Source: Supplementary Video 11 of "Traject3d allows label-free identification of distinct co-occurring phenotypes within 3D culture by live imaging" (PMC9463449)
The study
The authors film human PC3 prostate cancer cells and derived sublines growing from single cells into spheroids on a thin layer of Matrigel, by phase contrast in an IncuCyte (10x, every hour). Software tracks each spheroid, assigns it at each time to one of sixteen data-driven states (A to P) from size, shape and movement, and groups recurring state sequences into 'trajectories'.

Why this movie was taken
It is one of a set animating each trajectory; this one is trajectory 11. No fluorescent markers. Left to right: state motif (letter height = proportion of spheroids in that state, 12 h intervals); state outlines placed by PCA, with lines for transitions, circles for staying in a state, and greyscale for proportion; phase image of one computer-selected representative spheroid, outline coloured by its current state; plot of Area (red), Displacement (green) and DistanceTraveled (blue-grey) against frame number. Clock 1 to 96 hrs. The spheroid's exact cell line and scale are not given.

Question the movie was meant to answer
Which states do spheroids of this trajectory occupy over time, how do they move between them, and how do size and movement behave?

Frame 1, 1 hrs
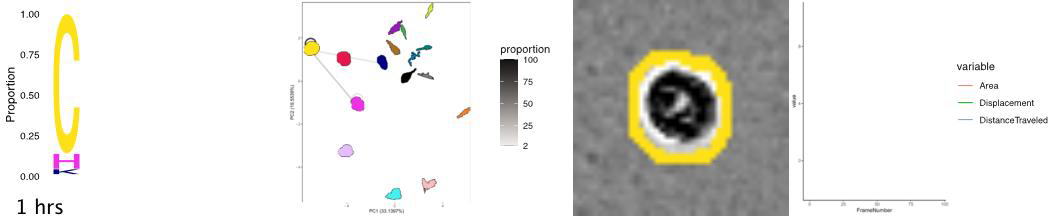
PC3 cells, a human prostate cancer line derived from a bone metastasis, are growing here on a thin bed of Matrigel, a basement-membrane gel rich in laminin and collagen IV. In such cultures, dividing daughters can stay together as a spheroid. Its shape reflects a balance: cortical actomyosin tension and cell-cell adhesion round it up, while integrin-based grip on the matrix and actin-driven protrusion spread, elongate or move it. PC3 populations are heterogeneous in that balance, and the sixteen states, from round to spindle-like or irregular outlines, sample it. The experiment asks which order of states the spheroids of trajectory 11 follow, and whether growth and movement change along with shape.

At 1 h the group is strongly uniform: roughly 85% of spheroids are in the compact, round state C, with small minorities in H and K. The representative is also in C, with a smooth, near-circular border, a strong phase halo and no protrusions, as expected of a thick, rounded body under tension and little spread on the gel. Mottling inside it could be organelles or cell boundaries, so I cannot say whether it is one cell or a few. Faint links to other states show that transitions out of C are minor, and the growth and movement traces have yet to begin.

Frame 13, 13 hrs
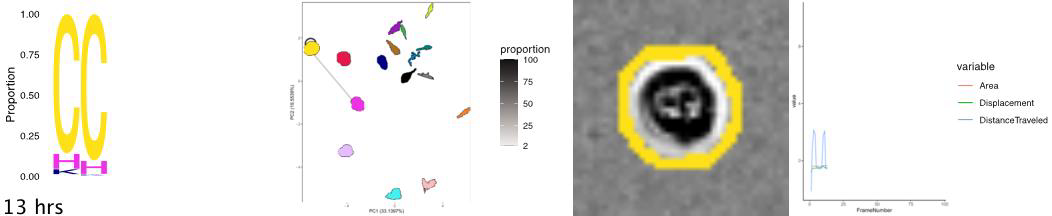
The spheroids are holding their rounded state. In the second 12 h interval C rises slightly to about 90%, H holds just under a tenth, and K all but disappears. Only the link from C to H remains on the map, so the few spheroids outside C differ modestly in shape and are not spreading or becoming spindle-like. Cortical tension and adhesion probably still outweigh grip on the matrix.

The representative remains round and without protrusions but enlarges modestly: by 10 to 13 h its footprint is about a fifth larger than in the first four hours, with most of the gain by 6 h. Growth, or some settling and flattening on the gel, would explain this. The almost flat Area trace hides it, so that trace is probably scaled against much larger spheroids or averaged over the group. The interior is reworked from one frame to the next, suggesting moving contents or cells turning over one another, but no cleavage furrow appears, so division cannot be confirmed.

DistanceTraveled spikes briefly near 3 and 11 h and returns to baseline while Displacement stays flat. The same spikes fall at the same hours in the movies of trajectories 10 and 12, so they are probably plate jolts or registration jumps rather than migration.

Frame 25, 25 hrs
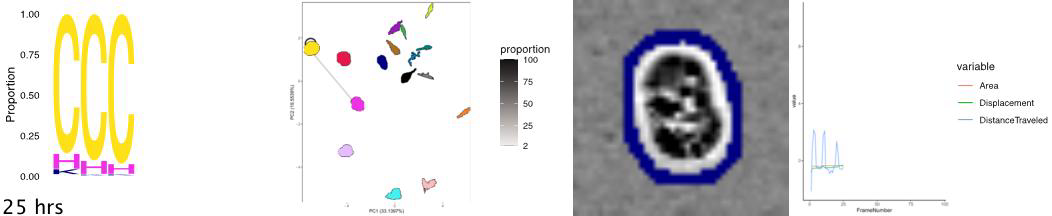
The representative abruptly gives up its round shape at the end of this interval, probably by dividing. It stays near-circular in C through 24 h, with a body only about a tenth longer than wide, then at 25 h is an oval about 1.6 times as long as wide and is reassigned to K. Its footprint is also about a quarter larger than over the previous four hours. One rounded cell replaced by two of half the volume lying side by side would give much the same gain, so this is unlikely to be reshaping at constant size.

The oval has a shallow indentation on one flank and bright bands across its middle, as two daughters pressed together might show. Two cells stacked in depth that slid side by side would look similar, and no furrow is caught at hourly sampling, so division is inferred. The border stays smooth and haloed, without protrusions, arguging against spreading or invasion.

The group does not follow: C accounts for just over 90% in the third interval, with H the main minority. The smooth Area trace shows no step at 25 h, so it probably describes the group rather than this spheroid. DistanceTraveled spikes a third time near 20 h, as it does in trajectories 10 and 12, so that again looks like a plate or registration event; Displacement stays flat.

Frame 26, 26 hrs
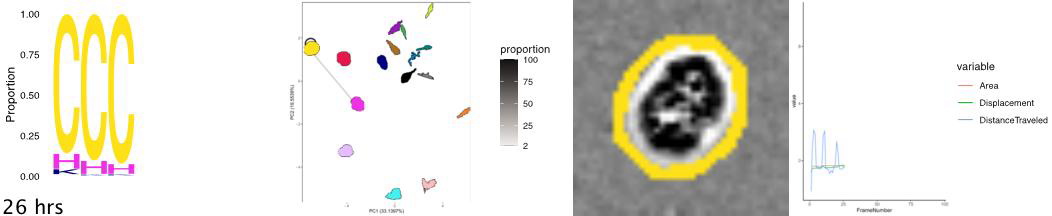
The representative is reassigned to C within an hour, but its body stays elongated, so the return of the label is not a return to the earlier round form. The outline becomes shorter while its width hardly changes, enough for C, yet the body inside is still about 1.5 times as long as wide, against about 1.1 before 25 h, and its footprint remains larger than before the change. Cortical tension and cell-cell adhesion have probably begun to draw two daughters together, with no firm spreading on the matrix to hold the pair stretched out.

The long axis is tilted by about 45 degrees from the previous hour, and a notch on one flank lies near a bright band crossing the interior. Two cells turning or sliding against each other would explain this, but no continuous boundary separates them, so one elongated cell remains possible.

The group's state proportions are unchanged, and Displacement stays flat, so there is still no sign of migration.

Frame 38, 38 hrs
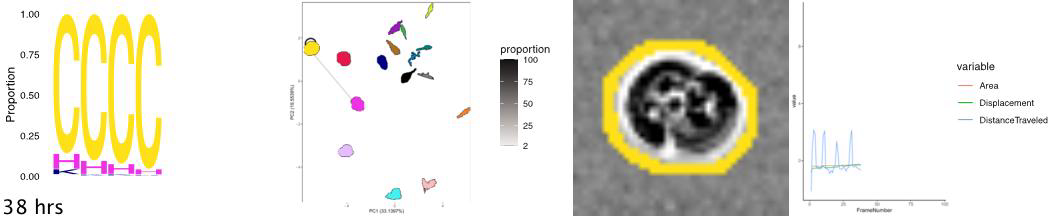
The representative now behaves as a small cluster, probably two cells held together, turning rapidly in place. Two lobes with deep opposing clefts already show at 27 h, fade into an oval with slight dents at 28 to 30 h, return by 31 to 32 h and persist to 38 h, when one notch is a deep cleft. This weakens the single-cell alternative, although the division itself was not caught.

The long axis changes by roughly 45 to 120 degrees every hour, most simply a turn of about 80 degrees per hour in one direction, or a full turn in four to five hours. The interior pattern tends to shift by a similar angle, which favours rotation of the whole pair over lobes merely sliding past each other. Hourly frames cannot exclude faster turning, or turning the other way by more than half a turn between frames. Rotation in place is also known from mammary acini (PMC4686989), and cells crawling against the matrix while held together probably drive it here.

The cluster stays in C while its footprint enlarges by about a tenth, so adhesion and tension keep it compact as it grows. Displacement stays flat; the DistanceTraveled spike near 31 h is shared with other trajectories and is unlikely to be migration. C reaches about 95% of the group, with H shrinking further.

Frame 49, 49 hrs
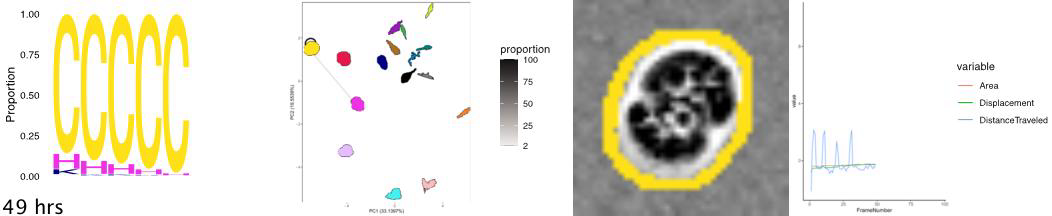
The representative cluster stays compact while its parts keep turning. The two-lobed outline comes and goes: it is faint at 40 and 42 to 43 h, shows a single deep cleft at 41 h, then is clear with opposing clefts from 44 to 49 h. That strengthens the case for at least two adherent cells, but no furrow or new daughter is resolved.

Until about 45 h the long axis keeps swinging by most of a right angle each hour, as before. From 45 to 49 h it moves in smaller steps, a little over a right angle in total, and apparently in the opposite sense, with the clefts moving along. The pair has therefore probably slowed and may have reversed, though similar lobes can be confused between frames and faster turning in the old direction would look much the same. Cells crawling against the matrix while held together probably drive this, and a change in which way they crawl would reverse it.

DistanceTraveled shows no new spike and Displacement stays flat, so this motion is not carrying the cluster across the gel. The cluster's own footprint grows by about a tenth, more than the Area trace suggests. In the fifth interval C reaches nearly all spheroids, with H a few percent: the group is settling into roundness, not spreading or invading.

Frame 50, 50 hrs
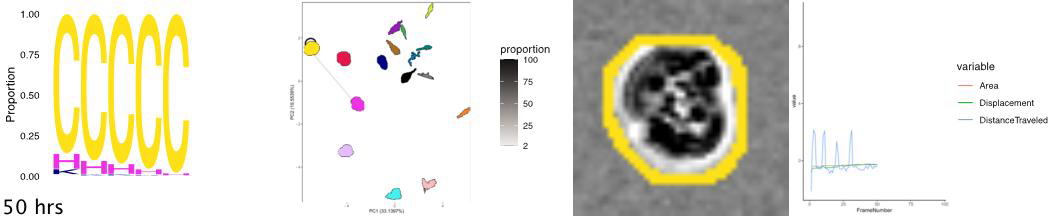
The representative cluster keeps turning as a connected body: in this one hour both clefts move round the rim in the same direction, each by roughly an eighth of a turn. The two moving together by similar amounts favours rotation of the whole cluster over one lobe simply sliding past the other, although hourly sampling leaves some ambiguity in matching two similar lobes. The cells probably crawl against the matrix while their contacts hold them together.

The turn is not perfectly rigid. One cleft becomes much shallower while the other stays open, and the interior is rearranged beyond what rotation alone would give: the round, bright-rimmed body near the centre is no longer recognisable. Cells shifting over one another, or contents moving in depth, could explain this. No furrow or new daughter is resolved.

The cluster remains smooth-edged and in C, Area and Displacement stay nearly flat, and the group pattern is unchanged, so the motion still reshuffles the cluster in place.

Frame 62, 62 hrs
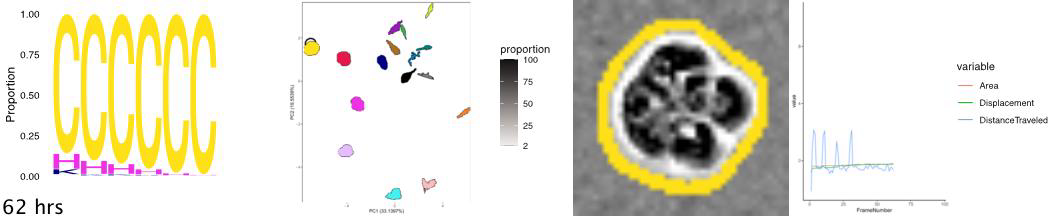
The representative cluster now looks like at least three and probably four adherent cells, and it reaches that form by alternating between lobed and compact shapes. A two-lobed outline persists to about 55 h, three lobes with notches between them stand out at 56 and 57 h, and the border smooths out by 58 h. At 60 h the cluster is a narrower oval with a broad halo, suggesting that cells pulled together or stacked higher off the gel. By 62 h it is broader again, with several clefts and two rounded lobes next to each other on one side.

Division would explain the extra lobes, and the two neighbouring rounded ones could be daughters, but no furrow is resolved; cells previously stacked in depth could also have turned into view. The clefts keep moving round the rim the same way to about 52 h, after which they change too much for rotation to be followed.

The footprint at 62 h is briefly about a tenth larger than the hour before, as the lobes push outward, a change the smooth Area trace does not show. Displacement stays flat, so this is still remodelling in place. In the sixth interval nearly all spheroids are in C and the C-to-H link disappears: the group now holds its compact state even more uniformly, while this cluster shows that substantial cell rearrangement can occur within it.

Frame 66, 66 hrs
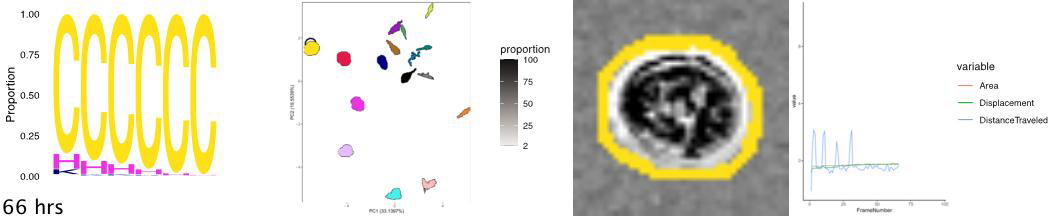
The representative cluster pulls itself compact again, in a rapid cycle of bulging and smoothing. The rounded lobe that stood out at 62 h is drawn into the outline by 63 h. A smaller lobe, set off by a notch, shows on the opposite flank at 64 h, the outline is bluntly triangular at 65 h, and by 66 h it is a smooth oval with no deep cleft. Cell contacts and cortical tension probably reabsorb each bulge, although a cell turning out of view beneath the others would look similar. The 62 h lobe could also have been a cell rounding for mitosis, but no furrow or daughter pair is resolved.

The interior is repatterned every hour, too much to follow single cells or call it rotation. A bright band reaching the rim at 66 h may be a cell boundary.

The cluster stays in C, and the group is unchanged. Its footprint at 66 h is about 15% smaller than at 62 h, a fall the Area trace does not show. Pulling in to a rounder, thicker body accounts for such a drop without any loss of cells.

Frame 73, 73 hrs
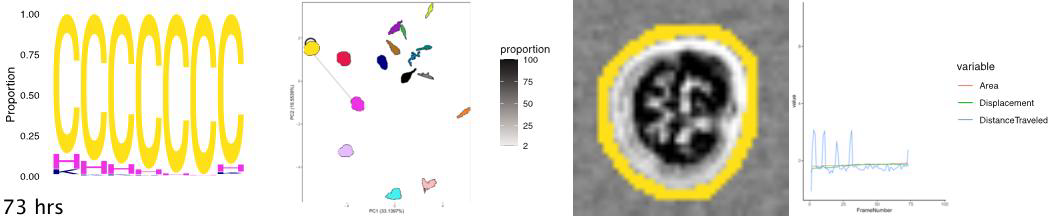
The representative cluster stays mostly compact for about five hours, then bulges and smooths again within two. From 66 to 71 h its border stays nearly continuous, oval to round apart from a bluntly triangular form with a shallow notch at 70 h, while its interior is repatterned hourly, so cells or their contents keep shifting beneath a smooth surface. At 72 h a rounded lobe and a neighbouring elongated one stand out, set apart by a bright cleft, which strengthens the case for at least three cells. By 73 h both are drawn in, leaving a shallow notch on one flank. Contact adhesion and cortical tension probably recompact it; lobes turning out of view could also contribute. No furrow is resolved, so division remains unproven.

The group's uniformity loosens slightly: in the seventh interval C slips to about 93%, H and a trace of K return, and the faint C-to-H link reappears. The settling into roundness was therefore not permanent. DistanceTraveled turns up at 73 h, but it does so at the same hour in other trajectories and Displacement stays flat, so this is probably a plate or registration event rather than migration.

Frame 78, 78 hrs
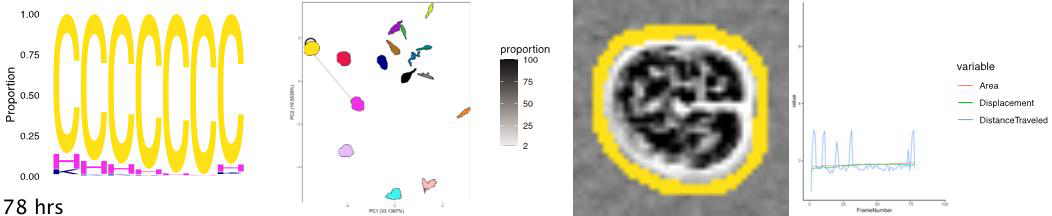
The representative cluster bulges, smooths and then opens a new internal boundary while staying compact overall. By 74 h it is longer, with two lobes meeting at a notch and a footprint about a tenth larger than the hour before; the notch is shallower at 75 h and by 76 h the border is nearly continuous, so contact adhesion and cortical tension again probably draw the lobes in. At 77 h a faint band runs from the centre toward one flank, and by 78 h a bright, narrow cleft occupies that path, reaching from the rim to about mid-cluster.

This is a clear candidate cell-cell boundary. Cells shifting apart along an existing contact, or a contact turning into view, could expose it. Cytokinesis is possible, but no rounded mitotic cell or ingressing furrow precedes it.

The cluster stays in C, and the group pattern is unchanged. DistanceTraveled makes a small, brief spike near 73 h and a taller one near 77 h. Both occur at the same hours in other trajectories, so they probably reflect handling or registration of the plate, and Displacement stays flat, so neither shows sustained migration.

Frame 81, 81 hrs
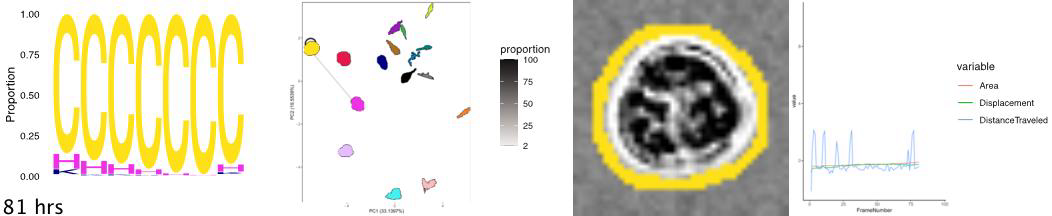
The representative cluster closes the cleft that opened at 78 h and rounds up again, while its interior keeps being repatterned. By 79 h the cleft is gone and the cluster is a tilted oval with a nearly continuous border. By 80 h it is rounder, and it stays near-circular at 81 h. Losing so deep a cleft within an hour suggests cells re-tightening a contact, or the contact turning out of view; it gives no support to a lasting separation.

At 81 h a bright, branched band runs from mid-cluster toward one flank and down to the rim, as boundaries between three or more cells might. It cannot be traced back to the 78 h cleft. The thin concentric rim at 80 and 81 h fits a thicker, rounded body, but could be a phase fringe.

The cluster remains in C and the group pattern is unchanged. DistanceTraveled has fallen back to baseline and Displacement stays flat, so the recompaction happens in place.

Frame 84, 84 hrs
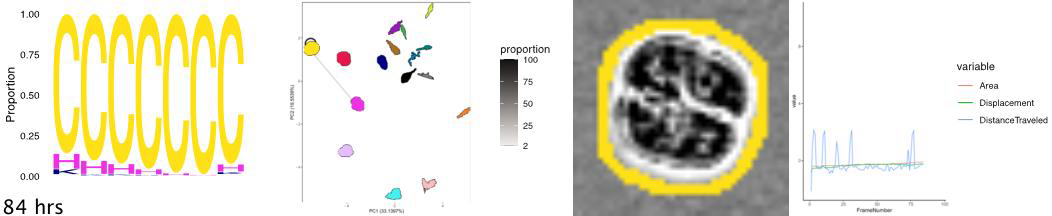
The representative cluster loosens from its near-circular form and, by 84 h, shows its clearest cell boundaries yet. At 82 h it is a broader oval with a bright band across its middle and a small notch in the rim. At 83 h it is rounder and the band is broken up amid a repatterned interior. By 84 h a narrow, curved boundary runs from one flank to the centre and bends toward another part of the rim, while a shorter cleft enters from the opposite flank. Together they mark out probably three cells or cell groups, the best support so far for at least three.

A similar cleft opened and vanished around 78 h, so contacts being repeatedly exposed as cells shift or turn explains this more simply than a fresh division, which cannot be excluded but shows no mitotic rounding or ingressing furrow. The sharp boundaries stay within a nearly continuous outline, so adhesion probably still holds the cells together.

The cluster remains in C, DistanceTraveled stays at baseline and Displacement flat, and the group pattern is unchanged: rearrangement continues in place.

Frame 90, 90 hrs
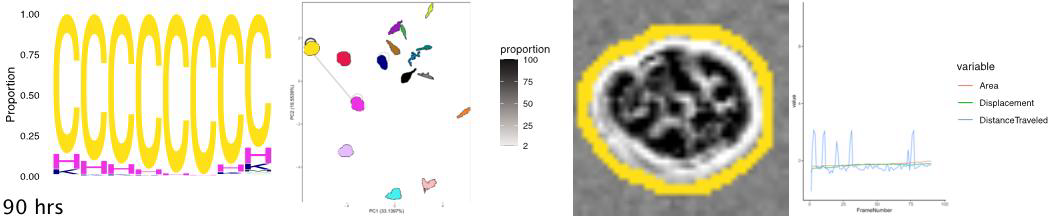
The representative cluster closes its clefts, compacts and loosens again, so the boundaries exposed at 84 h were transient like those before them. At 85 h one deep cleft still cuts in from a flank, but by 86 h the cluster is near-circular with no cleft. It turns bluntly triangular at 87 h, shows a notch and a band across one side at 88 h, and is smoother by 89 h. At 90 h it is a longer oval, with a notch setting off a lobe at one end. Cells probably keep shifting around one another while adhesion and cortical tension restore compactness; no furrow is resolved.

The group drifts further from uniformity: in the eighth interval C falls to just over 80%, slightly below its share at the start, with H around 10% and K about 4%. Faint circles on both H and K show that some spheroids now stay in those states instead of only passing through, and the one on K is new. Growing clusters may become harder to keep round, or some may be starting to spread; the representative's own footprint is now nearly three times its size in the first hours. C still dominates, the representative stays in it, and flat Displacement with baseline DistanceTraveled gives no sign of migration.

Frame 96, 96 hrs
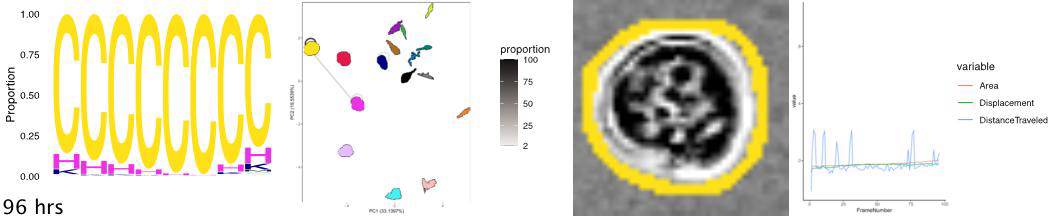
The representative cluster ends the movie by rounding up again, with its cells still rearranging inside. At 91 h a straight band runs across the body from near the notch, probably the contact between the smaller lobe and the rest. By 92 h that band is lost and the lobe is drawn in, and from 94 h the cluster is near-circular apart from shallow rim indentations, one still present at 96 h. Contact adhesion and cortical tension probably restore compactness, while the interior changes too much each hour to follow cells or prove division.

The cluster has nevertheless grown substantially: its footprint is about three times that of the first few hours, so cell gain is likely even though no division was caught. The Area trace ends only slightly above its start and badly understates this. A small DistanceTraveled spike near 92 h falls back and the trace turns up again in the last frames, but Displacement stays flat, so the cluster finishes without sustained migration.

The group pattern is unchanged, with C just over 80%. Trajectory 11 is therefore persistence in a compact, round state with minor exchange to H. This representative shows that such stability can hide both growth and continual internal remodelling.

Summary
In PC3 spheroids on Matrigel, growth, cell-cell adhesion, cortical tension and grip on the matrix together set the shape. Trajectory 11 stays compact: round state C holds about 85% of spheroids at 1 h, nearly all by 49-72 h, and just over 80% by 85-96 h, with H the main minority.

The representative spheroid is round for 24 h, then at 25 h becomes an oval with a footprint about a quarter larger, probably one cell becoming two. The K label lasts one hour, but the body stays elongated and two-lobed from 27 h. The pair turns in place at roughly 80 degrees per hour until about 45 h, then more slowly and perhaps in reverse to 52 h. Three lobes show at 56-57 h and probably four at 62 h. Until 96 h, lobes and clefts open and close within hours, so adhesion and tension probably keep restoring compactness.

The representative's footprint enlarges roughly threefold between the first and last hours, at a constant display scale. Cell gain is therefore likely, although no furrow was caught.

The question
The movie answers the state question clearly. C dominates all eight intervals. H and K are minor, and the chief exchange is C with H. That link is absent at 61-72 h and present again from 73 h; from 85 h faint circles show some spheroids staying in H and K.

Size and movement are answered partly. The Area trace rises only slightly and smoothly, missing both the representative's 25 h step and its threefold growth, so it is probably a scaled group average. Displacement stays nearly flat, with no sustained migration. The DistanceTraveled spikes near 3, 11, 20, 31, 73 and 77 h recur at the same hours in trajectories 10 and 12, so they are probably plate handling or registration events. One representative cannot show how individuals vary.

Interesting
1. The cluster appears to rotate without travelling (25-52 h), with a steady turn of about 80 degrees per hour to 45 h. Coordinated crawling on the matrix could drive it, as in mammary acini, where rotation is documented (PMC4686989). Confidence is moderate for rotation, low for its true speed, direction and the apparent reversal, because hourly frames can hide extra turns. Nuclear labels imaged every few minutes, with integrin or myosin inhibition, would test it.

2. Lobes and clefts appear and vanish within hours (56-96 h) while the state remains C. Contacts may be loosening and re-tightening. In other work, PC3 cells lack α-catenin and most invade Matrigel as N-cadherin-linked groups, whereas a subclone rich in E- and P-cadherin stays as spherical, non-migrating clusters (PMC3554680), so cadherin type could help set this trajectory. I am confident the outline changes, but less sure of the cause. Membrane and nuclear labels in 3D, cadherin staining and blocking adhesion or contractility would test it.

3. The group's uniformity peaks mid-movie and falls late, as H and K return; trajectory 12 shows a similar late fall. Larger clusters may be harder to keep round, or some may be starting to spread. Confidence is low, because the change is small and no spheroid count is given. Per-spheroid size at C exit, replicate wells and filming beyond 96 h would test it.

